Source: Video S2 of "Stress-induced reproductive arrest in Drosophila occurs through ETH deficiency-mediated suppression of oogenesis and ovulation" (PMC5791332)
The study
The authors ask how stress hormones affect egg production, and test whether ecdysis triggering hormone (ETH), a peptide released by Inka cells, acts on the female reproductive tract and on the octopamine neurons that innervate it.

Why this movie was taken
It belongs to the contraction assays on excised ovaries, in which ETH or octopamine is added to the bath. Here the treatment is 10 μM ETH, marked by a green arrow according to the caption. It is a single plain-light colour view with no fluorescent marker. For these assays the methods describe ovaries from virgin wild-type (Canton-S) females in fly saline, filmed through a stereomicroscope, with the agent added 2 min after recording began and recording continued until 4 min; the caption does not confirm the genotype or timing for this clip. Playback is 10X speed. No scale bar or clock is visible in the first and last frames.

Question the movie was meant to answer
Do the dissected ovaries move or change shape before and after ETH is added, and if so, where and how often?

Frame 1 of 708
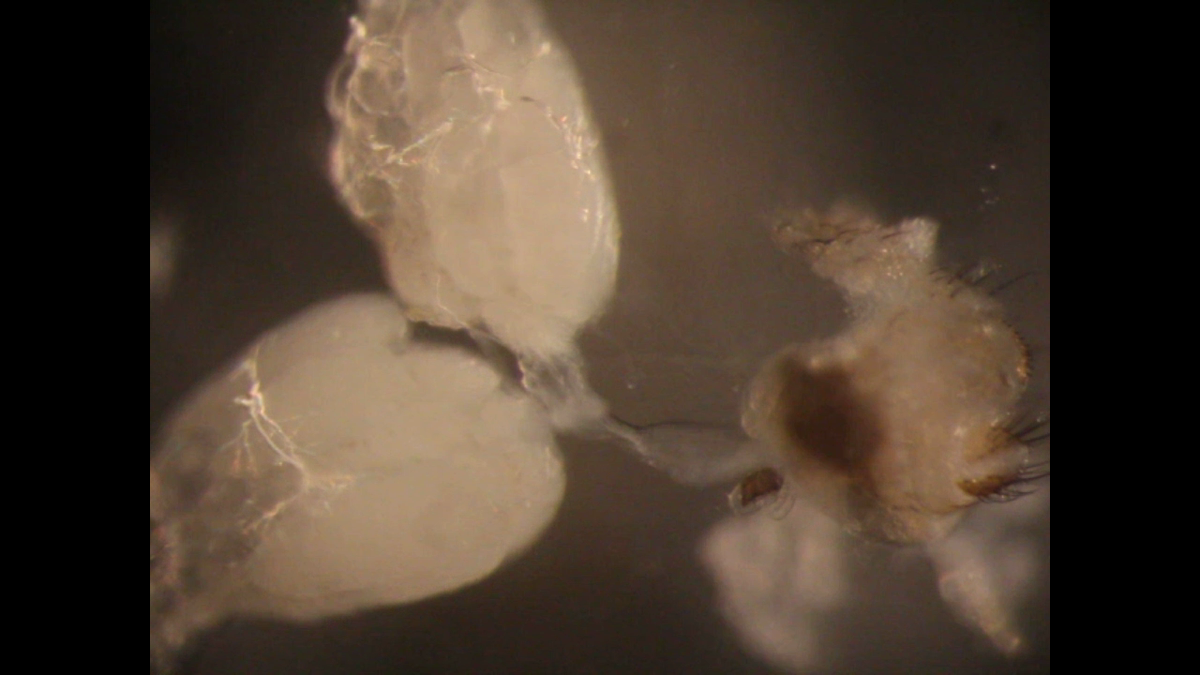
This is a female fly's reproductive tract cut free of the central nervous system: two ovaries joined through short lateral oviducts to a common oviduct, which runs to the uterine region and bristle-bearing terminalia. Each ovary is a bundle of ovarioles in which eggs mature toward the oviduct. A contractile peritoneal sheath wraps the bundle, and a muscle sheath wraps each ovariole. In earlier work, octopamine from neurons innervating the tract strengthens ovary contractions and relaxes the oviduct, helping eggs to be released and moved along. Here ETH in the bath will test whether a stress-linked peptide can engage this machinery, perhaps by making the severed octopamine terminals release transmitter, since their cell bodies are gone.

The ovaries are laden with late-stage eggs: opaque, yolk-filled follicles pack the oviduct-facing ends, while more translucent, probably younger tissue lies farther away. Bright, branching tracheae still hold air over both ovaries and can serve as landmarks for surface movement. The common oviduct is slender, with no egg visible inside, consistent with egg retention in a virgin. The small brown cap beside its lower end is probably a spermatheca; the larger dark mass may be gut contents. No arrow is shown, so this is presumably the pre-ETH baseline, though one frame cannot reveal whether the muscle is already contracting.

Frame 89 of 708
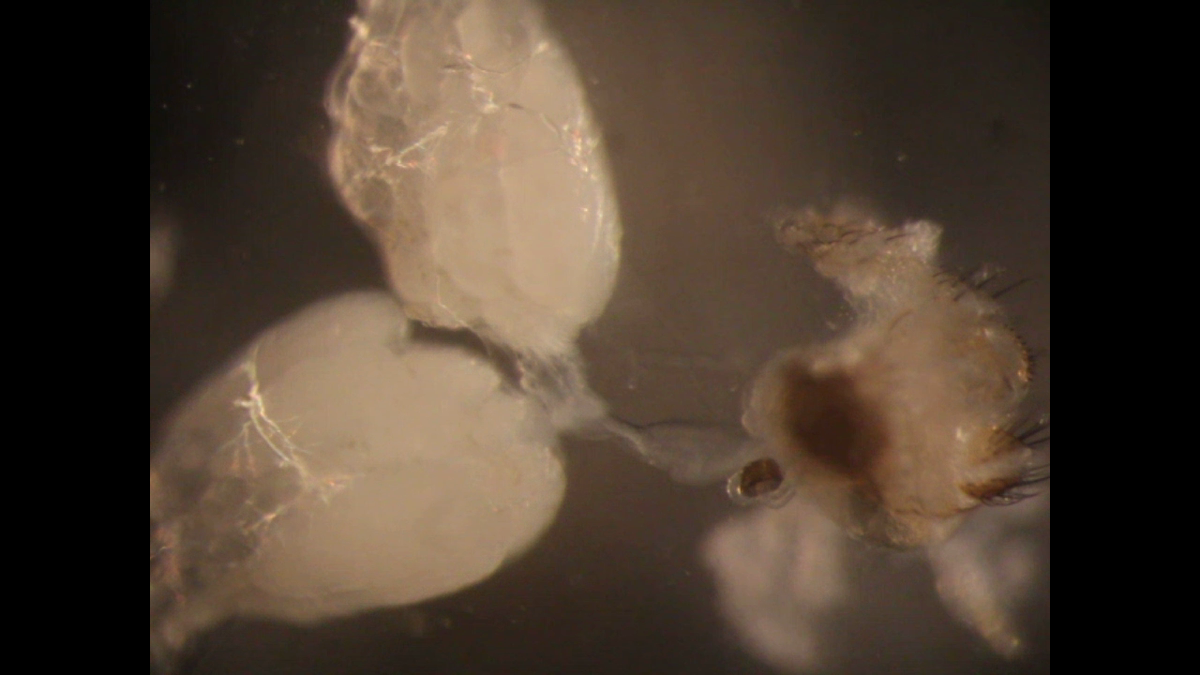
The lower tract twitches rhythmically while both ovaries stay close to quiescent. In the first 15 s or so (taking the clip as 4 min), the spermathecal capsule, common oviduct and terminalia jerk together four times, about 2 to 4 s apart, and each jerk springs back within a second. That rebound points to muscle, probably in the oviduct, uterus or hindgut, still firing without central drive. In isolated tracts each organ has its own muscle rhythm (PMC1526757), so this needs no hormone. The twitches then stop, and the capsule swings more slowly to show a rounder face without returning, through relaxing tone in its duct or plain settling.

The ovaries take almost no part. Both keep their length, width and outline, their ripe eggs stay packed at the oviduct-facing ends, and at most a tracheal branch on one ovary shifts slightly. The common oviduct stays slender and holds no egg. No arrow has appeared. If the stated protocol applies, this is the first 30 s of a 2 min baseline, so the lower-tract twitching cannot be credited to ETH.

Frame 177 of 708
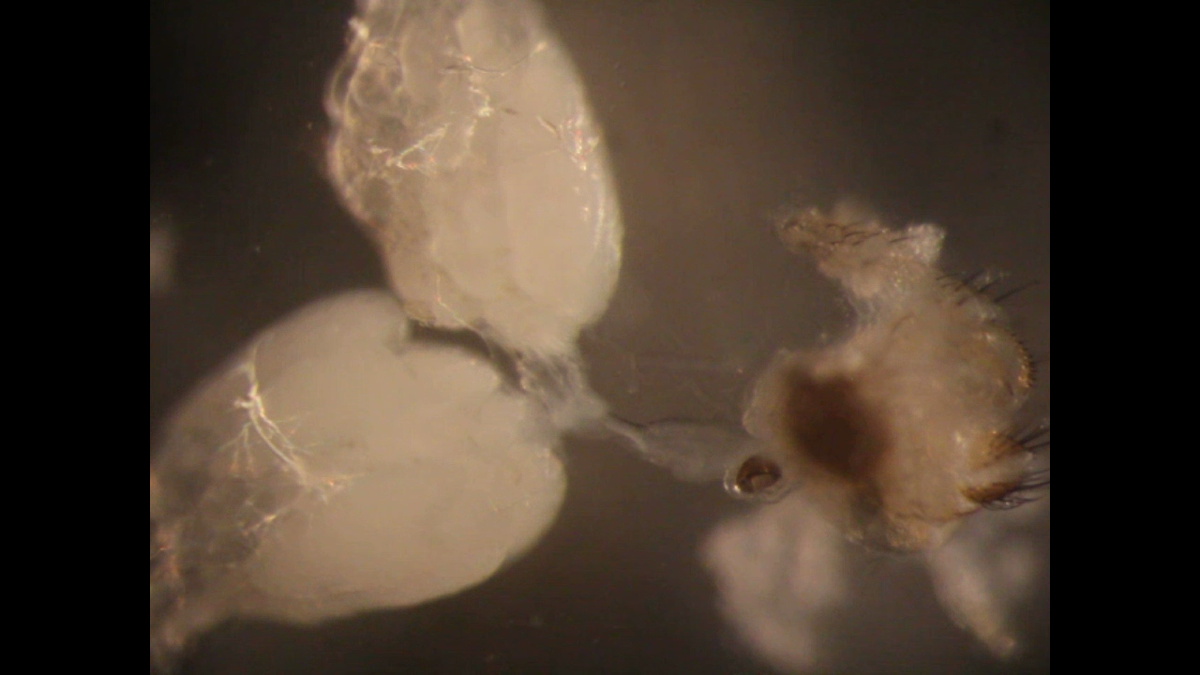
The ovaries stay at rest through this second stretch of baseline. Both keep their outline, their ripe follicles remain packed toward the lateral oviducts, and the common oviduct is still slender and egg-free. Tracheae over both ovaries only drift slowly along with the tissue beneath them, so neither the peritoneal sheath nor the ovariole sheaths are squeezing detectably.

The lower tract has gone quiet too: its early twitching does not return. The spermathecal capsule finishes a slow turn, now showing a dark rim around a paler center, perhaps the indented base where its duct enters. Because it turns gradually in one direction without springing back, settling or a slow fall in duct tone is likelier here than the pulsed muscle activity that jerked it at the start.

No arrow has appeared, so this is still presumably pre-ETH. With their central input cut, these ovaries show little spontaneous drive, a quiet background for the test.

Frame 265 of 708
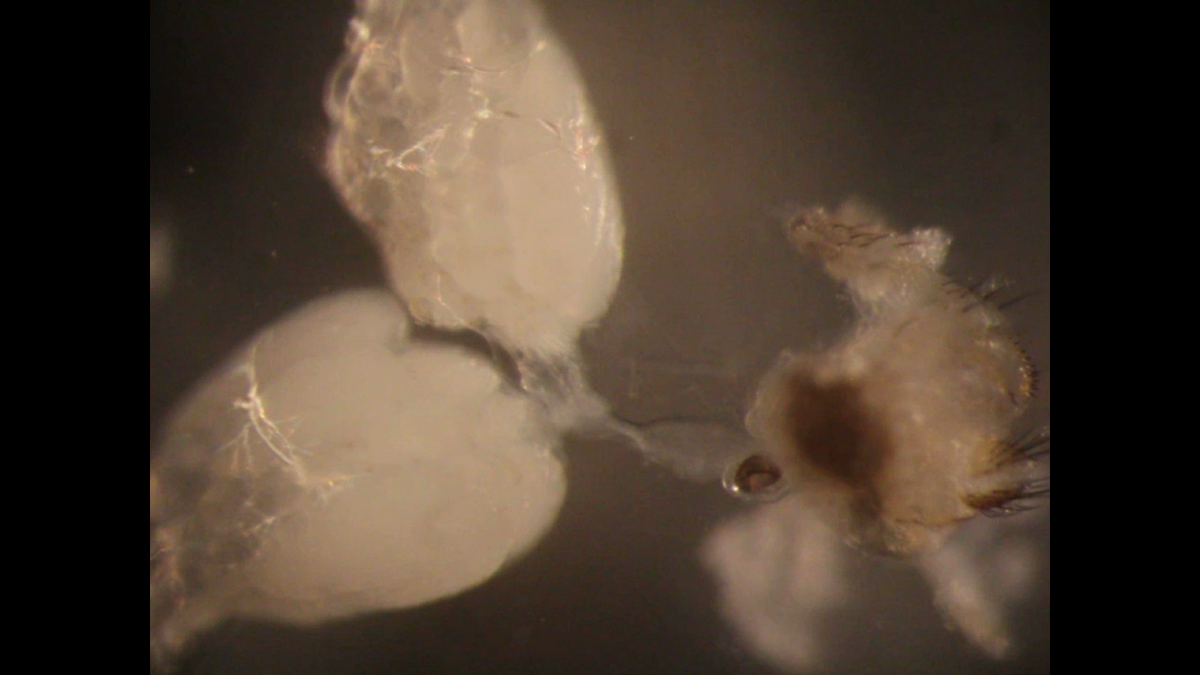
The ovaries remain relaxed: neither one shortens, narrows or bulges, and their tracheal branches hold almost the same positions. The ripe follicles stay packed against the lateral oviducts, and the common oviduct is still slender with no egg in it. One brief, very slight shift moves most of the preparation the same way at once, so it is passive jostling rather than a contraction.

What little lasting movement there is lies in the terminalia, where the bristled cuticle flap creeps a short way outward, away from the ovaries, without a visible rebound. The spermathecal capsule has nearly stopped turning. Slow drift that fades fits passive settling of cut tissue, or muscle tone slowly running down, better than rhythmic uterine or hindgut contraction.

No arrow has appeared. By the stated protocol this is about 90 s in, still before ETH, so most of the baseline has passed without an ovary contraction. That quiet is not a given: isolated fly tracts often contract on their own, in bouts separated by 0.3 to 2.5 min (PMC1526757). These sheath muscles are therefore either poorly excited or in a long pause between bouts.

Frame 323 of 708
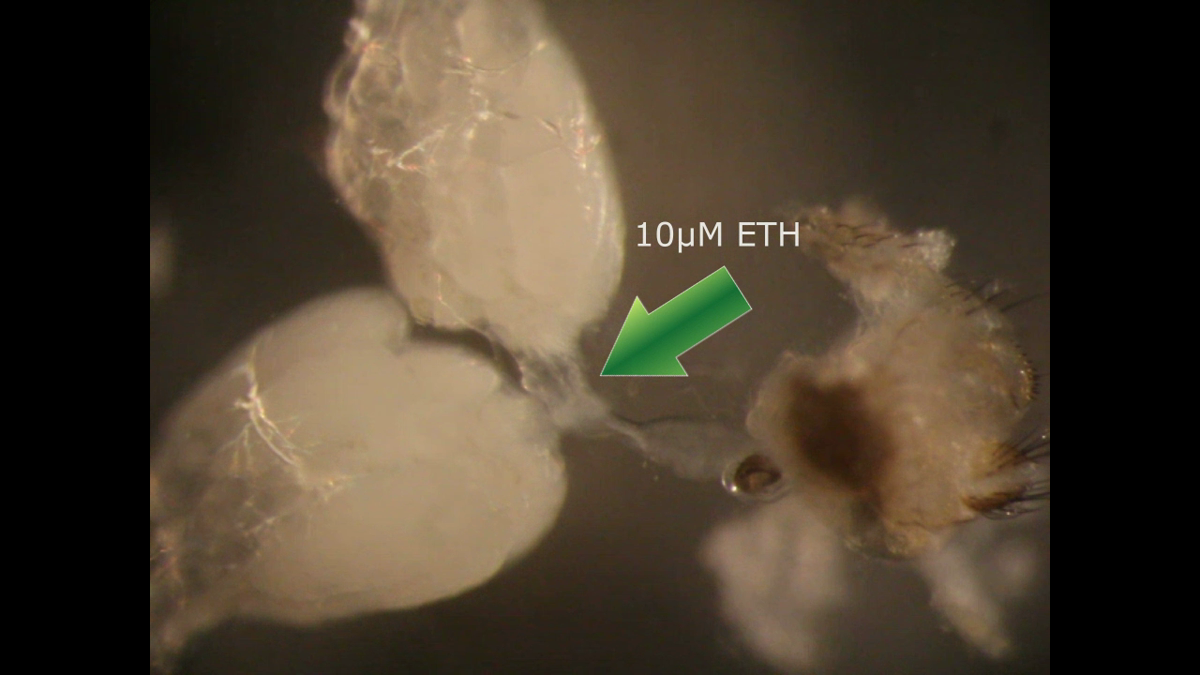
ETH delivery seems to begin in this interval, but the ovaries have not yet responded. The arrow labelled 10 μM ETH fades in, and a few seconds later the whole preparation rocks one way, then the other, and settles within about 2 s. Both ovaries, the oviduct, the capsule and the terminalia move together, and even the loose tissue nearby shifts a little, as fluid entering the bath would make them; muscle would draw parts toward one another. Afterward both ovaries keep their length, width and outline, the ripe follicles stay packed against the lateral oviducts, and the common oviduct is still slender and egg-free. The illumination shifts as the arrow appears, so crisper follicle borders are not evidence of squeezing.

A lag is expected if ETH works indirectly. The peptide must diffuse to the tissue, bind its receptor, perhaps on the severed octopamine terminals, and raise calcium there to release octopamine, which would then excite the sheath muscle. Slow mixing alone could also explain the silence. If the clip spans 4 min, the arrow appears at about 100 s, somewhat before the stated 2 min.

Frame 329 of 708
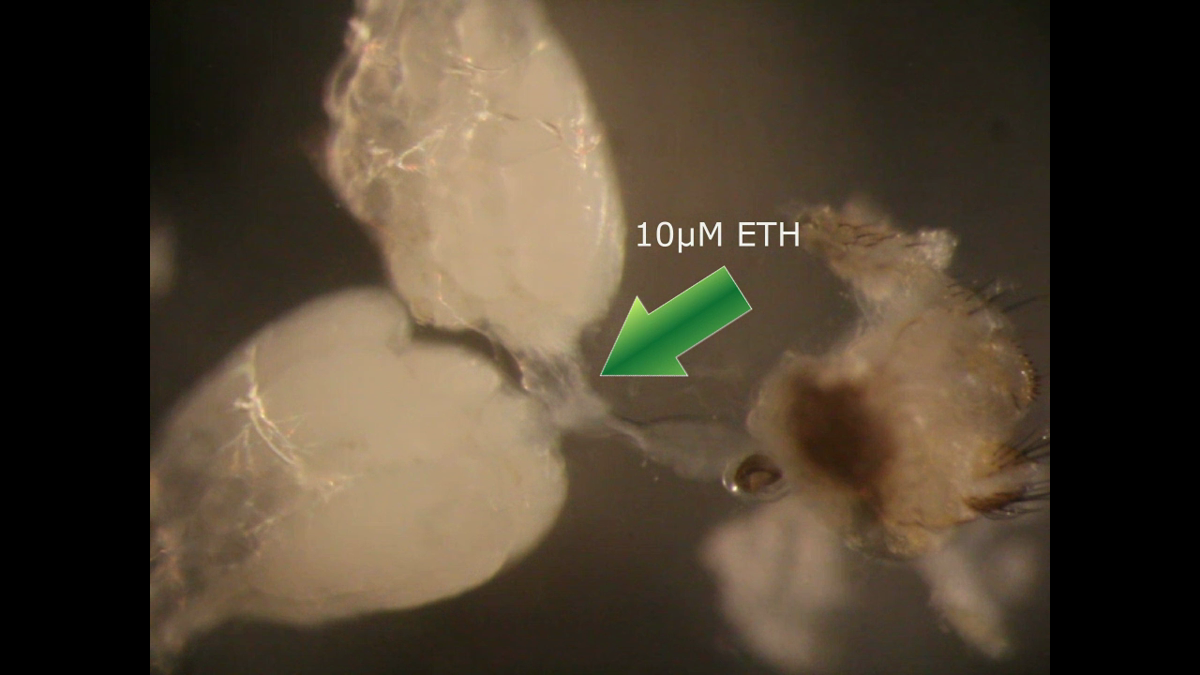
Both ovaries stay relaxed in the moments after the ETH label reaches full strength. Tracheal branches on each surface keep their spacing, and the outlines, packed ripe follicles and slender, egg-free common oviduct hold their shape. A slight overall brightening affects the whole preparation, so it does not indicate a change in muscle tone.

If the clip spans about 4 min, this interval covers only around 2 s, so the stillness says little about whether ETH works. It does show that the rocking a few seconds earlier did not set off an immediate, sustained squeeze. If that rocking marked the first hormone reaching the bath, the peptide is probably still mixing through the saline and reaching its receptors. Any octopamine release and calcium rise in the sheath muscle would have to follow, though neither can be seen here.

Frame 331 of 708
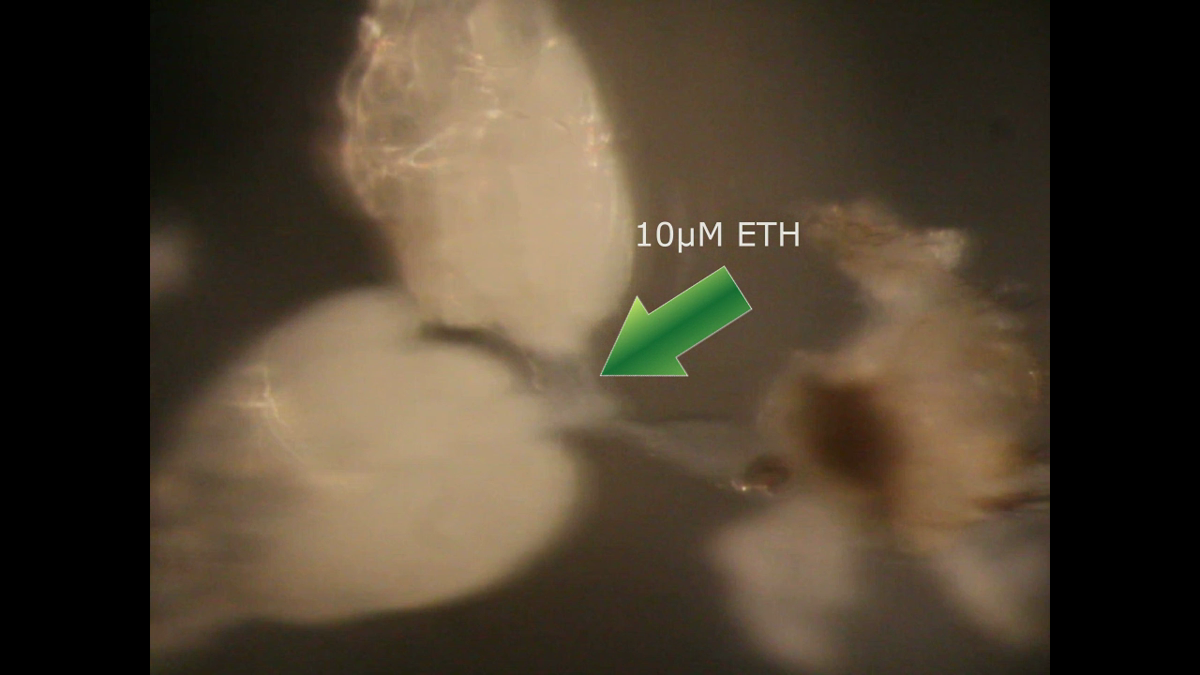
The preparation is being jostled passively again, this time harder, most likely as more of the ETH solution enters the bath; the ovaries are not contracting. Both ovaries, the oviducts and the terminalia lurch the same way, by about 3% of an ovary's width, and blur together within two frames, under a second if the clip spans 4 min. The loose tissue beside them moves less, as it is not tethered to the tract. A sheath contraction would instead shorten or narrow an ovary and draw its tracheae closer together, yet the ovaries keep their proportions. The blur, probably from fluid raising or rippling the saline, hides fine sheath movement and makes the spermathecal capsule's changed look unreliable.

Hormone delivery may therefore be spread over several seconds, with a gentler rocking first and this stronger push now. That leaves the start of receptor exposure uncertain, so the silence so far cannot be read as signaling lag. Flow may also stretch the muscle, so movement in the next moments will not by itself be evidence of ETH action.

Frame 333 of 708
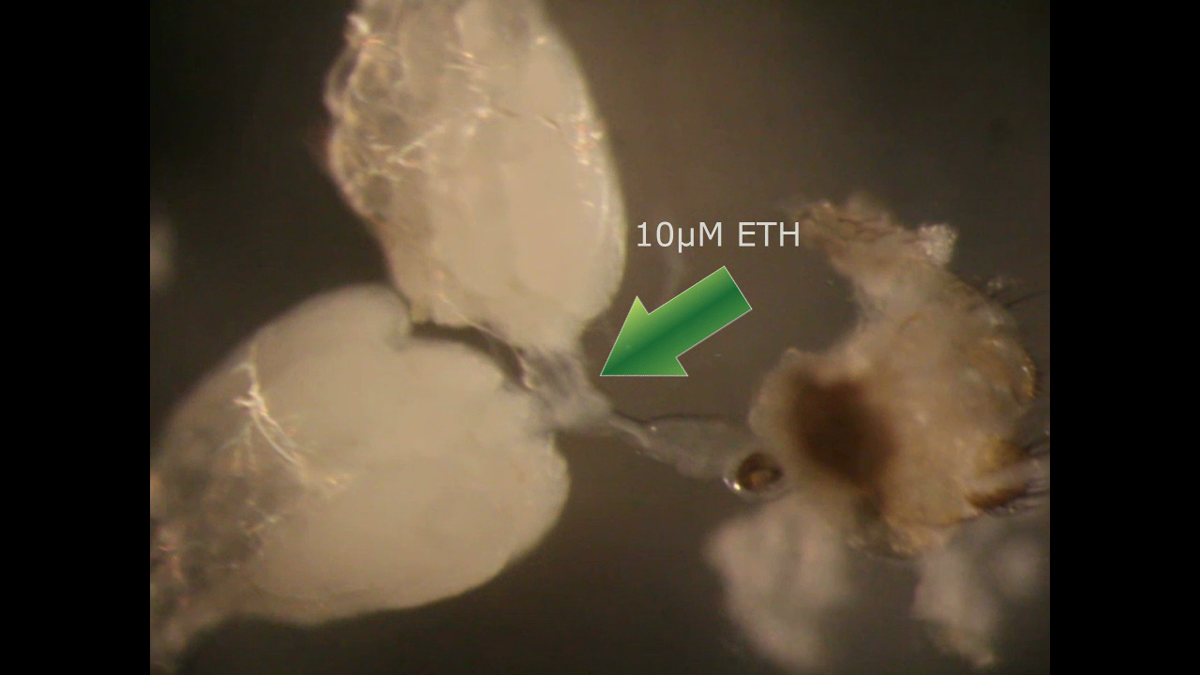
The preparation is settling after the jolt, and neither ovary has begun to contract. Ovaries, oviducts and terminalia shift back together by a small amount and regain sharp detail, all within about a second if the clip spans 4 min. Muscle shortening would pull parts toward one another, but each ovary keeps its proportions, its ripe follicles stay packed against the lateral oviducts, and the common oviduct remains slender and egg-free. The tracheae look more extensive only because focus has returned.

The spermathecal capsule again shows its dark rim and paler center, so its odd look during the jolt was blur rather than a response of the lower tract.

The tissue therefore seems to have come through the addition intact, with its sheath still relaxed. ETH has probably reached the saline around it, but a second is little time for the peptide to penetrate the sheath and, if it acts through the severed terminals, trigger octopamine release. Later local shortening or repeated squeezing would be more telling than this shared shift.

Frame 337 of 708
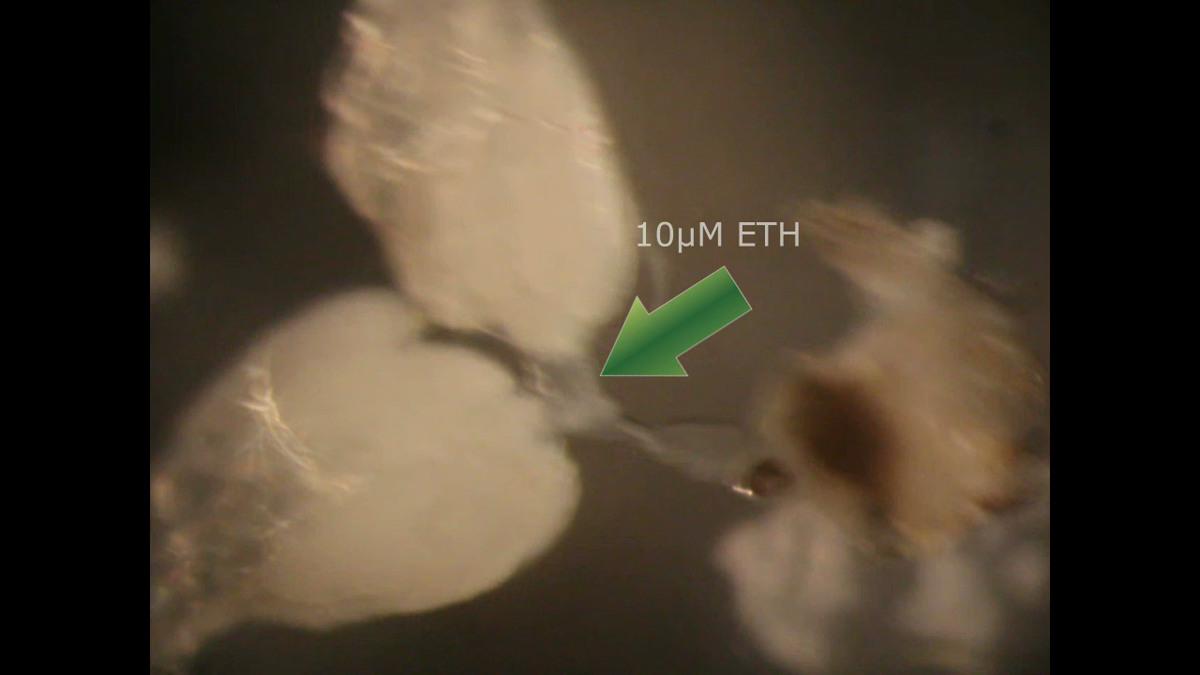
A further passive jolt, the third since the ETH label came up, strikes the preparation, so the bath is still being disturbed and no ETH-driven contraction can be recognized yet. The tissue is still and sharply defined at first. Then both ovaries, the oviduct junction, the spermathecal capsule, the terminalia and even the loose tissue nearby shift together toward the terminalia and smear, and they stay smeared. Sheath muscle could not move unattached tissue in step with the ovaries. The fine tracheae smear into parallel streaks, as a rippling saline surface would make them, while the broad ovary shape and packed follicles persist. The common oviduct shows no egg-sized bulge.

ETH may be arriving in pulses or still mixing, leaving the start of receptor exposure uncertain by several seconds. Weak sheath twitches could be hidden now, so the first fair test comes once the saline calms.

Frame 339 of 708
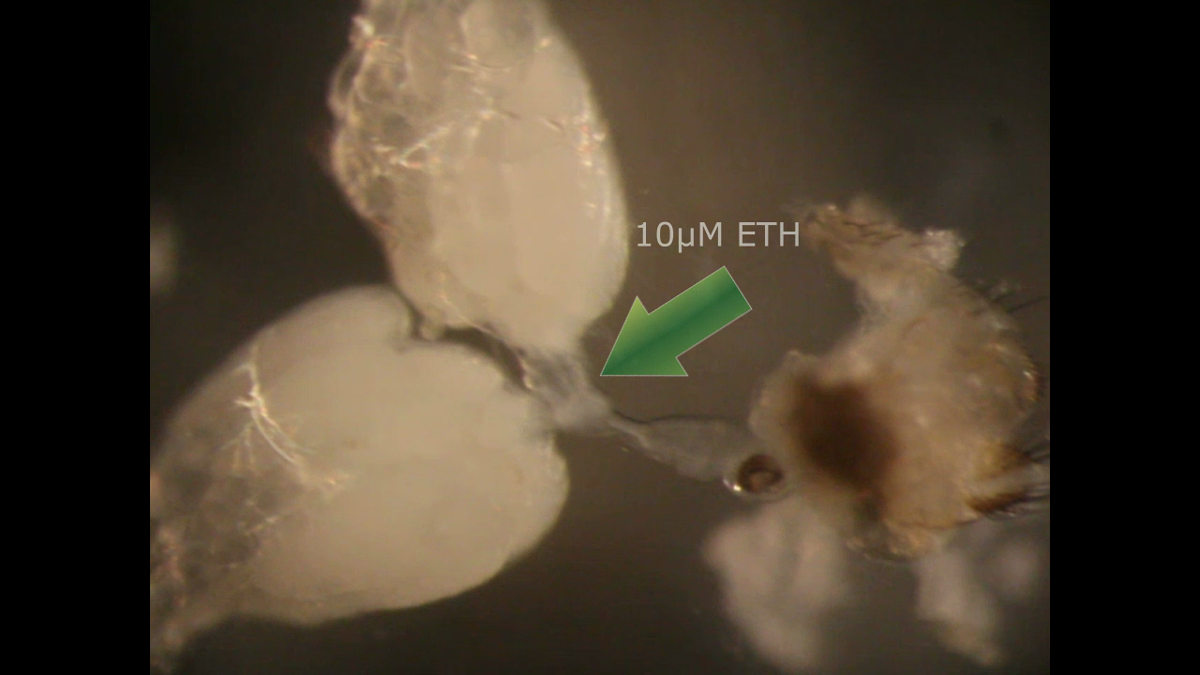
The tract springs back from the latest jolt with its muscle apparently still relaxed. Both ovaries, the oviduct junction, the spermathecal capsule and the terminalia move back together, away from the terminalia end, by a similar small amount, and the loose tissue beside them goes too. Contraction would instead draw parts of the tract toward one another. As the saline calms, the tracheal branches sharpen in their former arrangement, each ovary keeps its proportions, and the ripe follicles stay packed against the lateral oviducts. The common oviduct remains slender, with no egg entering it.

Three disturbances have now passed without an instant squeeze, so stretch or flow does not excite the sheath within the same second or so. Only about a second has passed since the last jolt began, if the clip spans 4 min, so a delayed mechanical effect remains possible. It is probably also too soon for the last of the peptide to penetrate and trigger any octopamine release, although the first rocking, some 9 s ago, may already have delivered some. This pause may be as brief as the last.

